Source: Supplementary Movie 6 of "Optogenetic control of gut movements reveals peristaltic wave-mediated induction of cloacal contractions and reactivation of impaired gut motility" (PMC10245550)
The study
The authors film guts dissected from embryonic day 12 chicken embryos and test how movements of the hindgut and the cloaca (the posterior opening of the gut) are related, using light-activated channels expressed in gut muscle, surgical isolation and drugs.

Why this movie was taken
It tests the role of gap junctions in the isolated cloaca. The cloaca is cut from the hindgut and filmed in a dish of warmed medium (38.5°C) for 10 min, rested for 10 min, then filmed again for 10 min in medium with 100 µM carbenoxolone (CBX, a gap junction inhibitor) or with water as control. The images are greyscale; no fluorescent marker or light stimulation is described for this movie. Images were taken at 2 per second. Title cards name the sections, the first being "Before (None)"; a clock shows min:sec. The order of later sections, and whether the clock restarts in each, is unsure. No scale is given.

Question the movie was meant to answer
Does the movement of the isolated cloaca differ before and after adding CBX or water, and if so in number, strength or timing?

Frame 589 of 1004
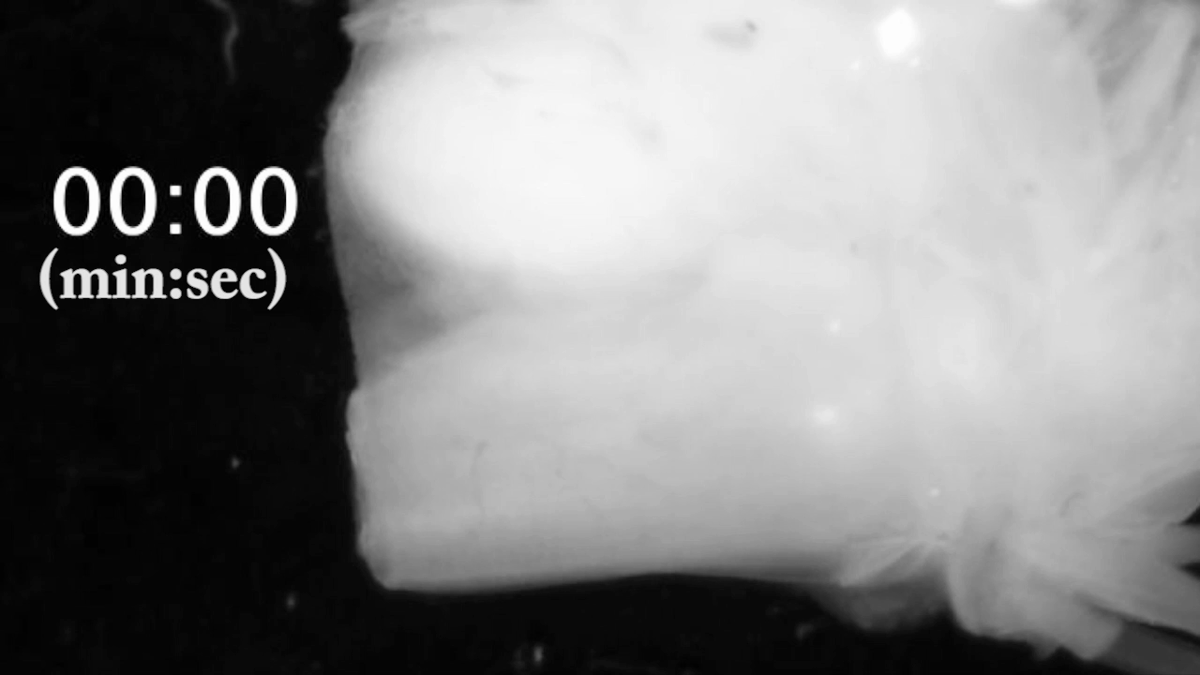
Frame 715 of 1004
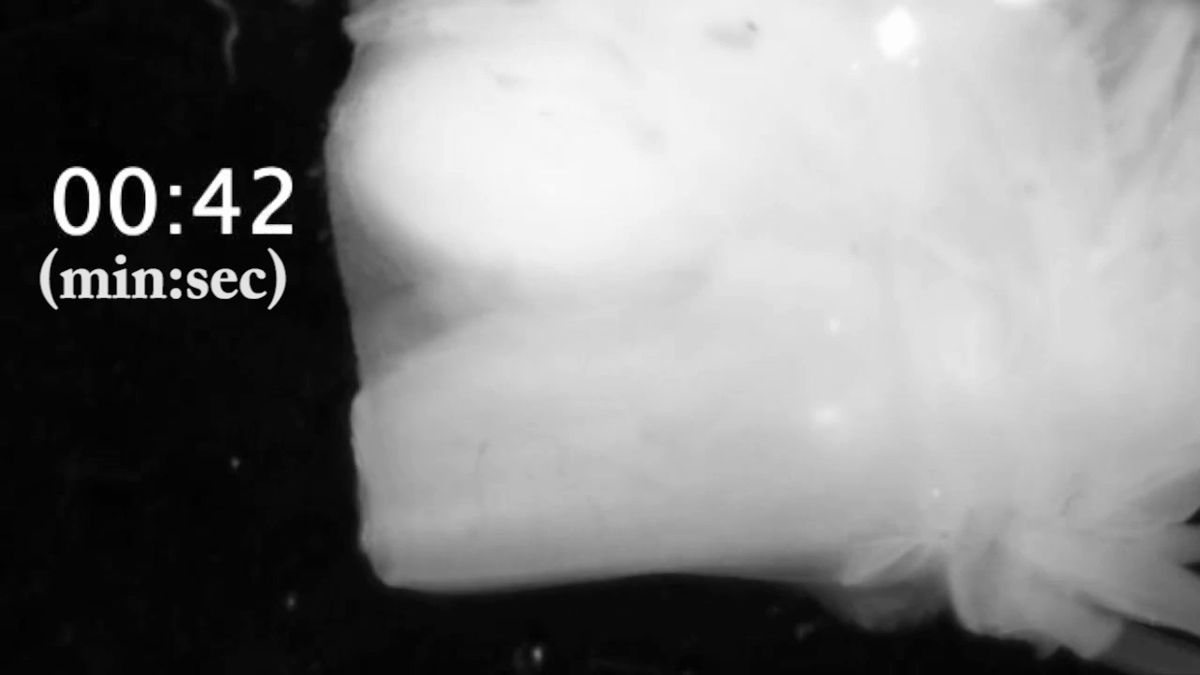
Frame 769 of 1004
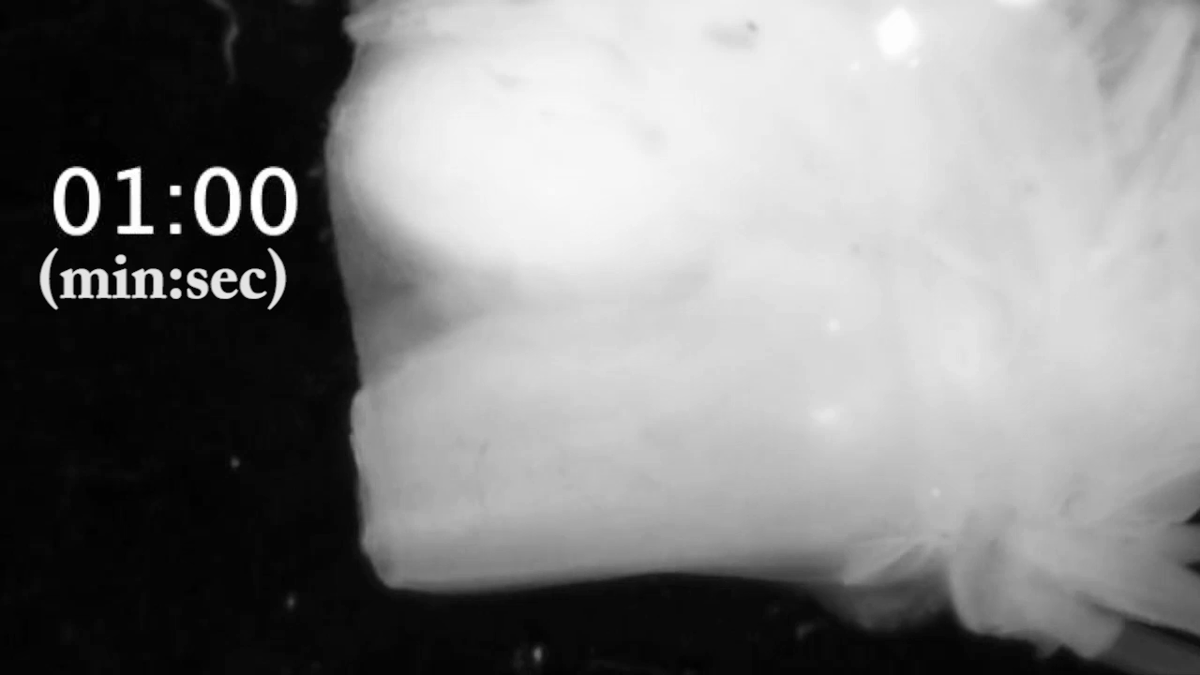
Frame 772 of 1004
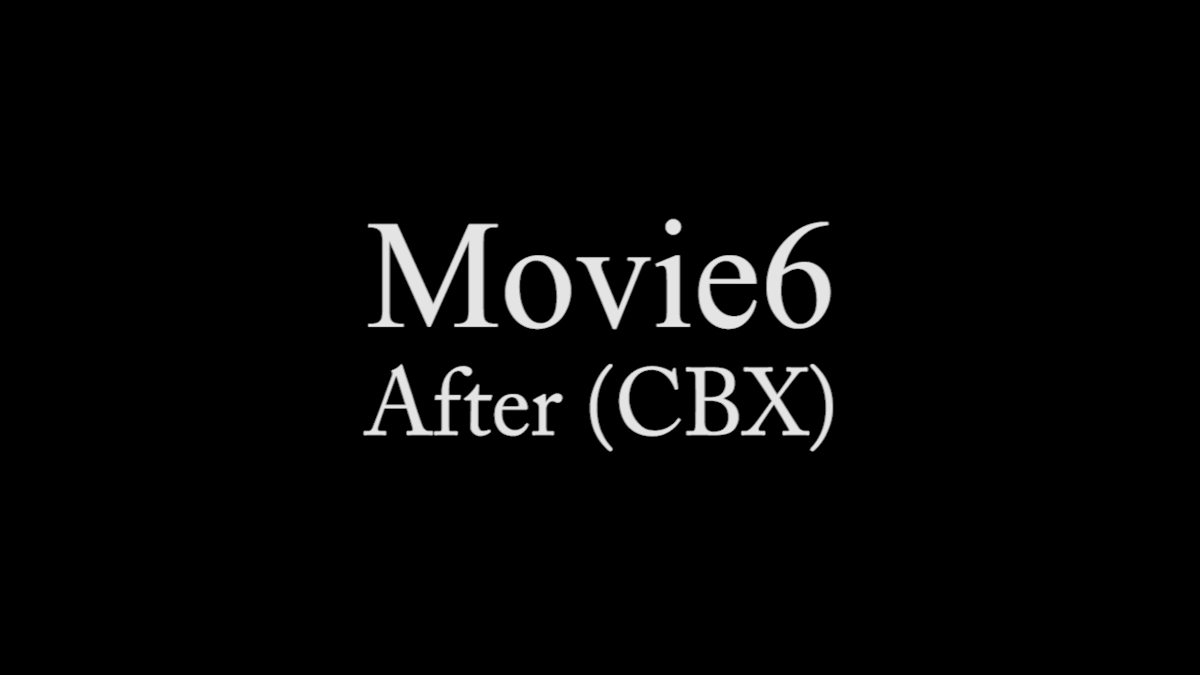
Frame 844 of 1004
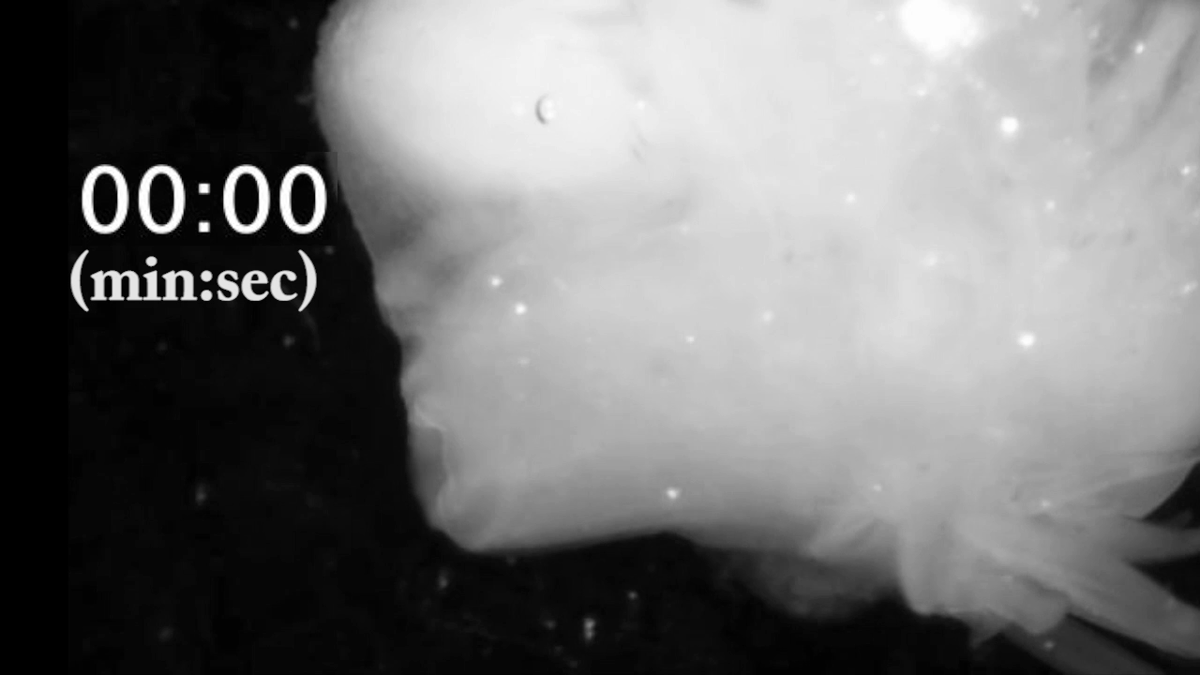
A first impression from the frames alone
Isolated cloacal muscle contracts far more strongly in CBX than before it. Seen: the untreated cut end draws in four times by about 1% of lobe length. In CBX it draws in by about 7 to 9% (peak at 26 to 27 s), then more weakly at about 41 s and slightly at about 51 s, with recoil between and debris still. Number and spacing change much less than size. The water cloaca also became more active, but only reached 2 to 3%. Inference: coupling to quiet tissue may drain current and restrain the muscle, so blocking it releases strong contraction. CBX acting on nerves, calcium channels or pannexins, or late recovery from surgery, are rivals. A gap junction inhibitor would more simply be expected to weaken a coupled muscle.

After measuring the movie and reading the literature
Gap-junction drug makes isolated cloaca contract strongly
A chick embryo cloaca cut from its gut barely moves, but with the gap junction inhibitor carbenoxolone its cut end pulls in strongly and repeatedly, which the source paper itself reports and plots.

What cannot be settled comes first: the source experiment has no second gap junction blocker, inactive relative, nerve block or washout, and it tests contraction counts rather than sizes. The movies cannot supply these, so the mechanism is open.

What is seen is clear. A chick cloaca cut from its hindgut largely stops its strong contractions, as this group had shown. In carbenoxolone (CBX) the cut face pulls in by 6.6-6.8% of lobe length at 26 s, 3.4-3.7% at 40 s and about 0.5% at 51 s; the same cloaca before moved by 0.2-0.3%. Debris stays still and equally sharp, so this is not a shift or focus change. Strong retraction appears in 3 of 3 filmed CBX cloacae and 0 of 3 untreated ones, although only one CBX cloaca has its own 'before' clip.

Some measurements go against the finding as written. The untreated pulls are well below 1%, and some apparent activity is a compression pulse. The water cloaca reaches 2.6-4.3%, so as a fraction of the lobe CBX's largest pull is only about 1.5-1.8 times water's. Handling or recovery therefore explains a part. 'Number and spacing change much less than size' comes from comparing single minutes; the plotted 10 min traces for this cloaca show about four small twitches before and more than 15 large peaks after.

The paper already reports the result: 'intense amplitudes', this movie cited, traces plotted, and median 12.5 against 3 peaks per 10 min with six cloacae each. It also infers a latent ability held down by gap junction signals, perhaps by spreading nitric oxide. The reader's electrical-loading version is a variant with no test.

Rivals stay live. CBX at this dose acts on calcium release and mitochondria in endothelium without gap junctions. Enoxolone first excites and then silences embryonic mouse gut, although CBX activity here does not fade. Chick hindgut organoids showed no detectable contraction change in 100 uM CBX.

One modest point is left: the plotted water cloaca has about 11 peaks at or just below the counting threshold, so some of the published rise in number may be a rise in size. That rests on one plotted cloaca counted by eye, and the nearly flat untreated trace speaks against it as the whole story. The finding is ordinary, largely seen correctly, and already published.

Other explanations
1. Off-target CBX action, about 40%. For: 100 uM CBX blocks IP3-evoked calcium release and depolarises mitochondria in endothelium, not through gap junctions; 100 uM CBX had no detectable effect on chick hindgut organoid contractions. Against: blocked calcium release would more simply weaken muscle. Untested in cloaca.
2. Over-excitation typical of these blockers, about 30%, overlapping the others. For: enoxolone gives a burst of calcium waves in embryonic mouse gut, then silence by about 10 min. Against: activity here spans minutes 10-20 without fading.
3. Recovery from surgery or handling: a part for certain, under 10% as the whole. For: water raises the median from 0 to 3 per 10 min and the filmed water cloaca pulls 2.6-4.3%. Against: 12.5 vs 3.
4. Stage, focus or brightness artefact, under 2%.
5. Clip choice: shown, for the number and spacing claim only.

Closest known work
Nearest: PMC10245550 (opened, the source), same result and same gap junction inference; left over is only the electrical-loading idea (untested) and the uncounted small peaks.
PMC8874353 (opened): isolated cloaca loses strong contractions, repeated 5 times; no CBX test in the passages read.
PMC12373395 (opened): 100 uM CBX or 18b-glycyrrhetinic acid, no detectable effect on chick hindgut organoid contractions (CBX interval medians 14.0 and 11.9 s).
PMC11458798 (opened): enoxolone first excites, then silences calcium waves in embryonic mouse gut.
PMC6335571 (opened): 18b-glycyrrhetinic acid reduces bladder contraction amplitude, the opposite direction.
PMC9328419 (opened): off-target actions of CBX in endothelium.
PMC11903454 (opened, passages only): suppressed latent rhythm in chick caecum, unveiled by cutting (abstract); no CBX passage returned.

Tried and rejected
Stage shift, focus and brightness as causes: rejected. Frame-difference peaks in untreated sections: many are the codec pulse, also in background and body. Optical flow at the folding CBX cut end: unreliable. Phase correlation of the body read zero x motion everywhere while optical flow saw 4.7 px in CBX, so it is too insensitive to count as a control. Whole-face tracking at threshold 80 failed in CBX (an impossible 161,680 px), so only 40 and 60 are used there. First reading of Movies 5 and 7 ran out of memory, redone. Lobe lengths are approximate and no scale is given, so percentages between cloacae are rough. Searches found no other gut paper with contraction enhanced by CBX; only open papers were searchable.

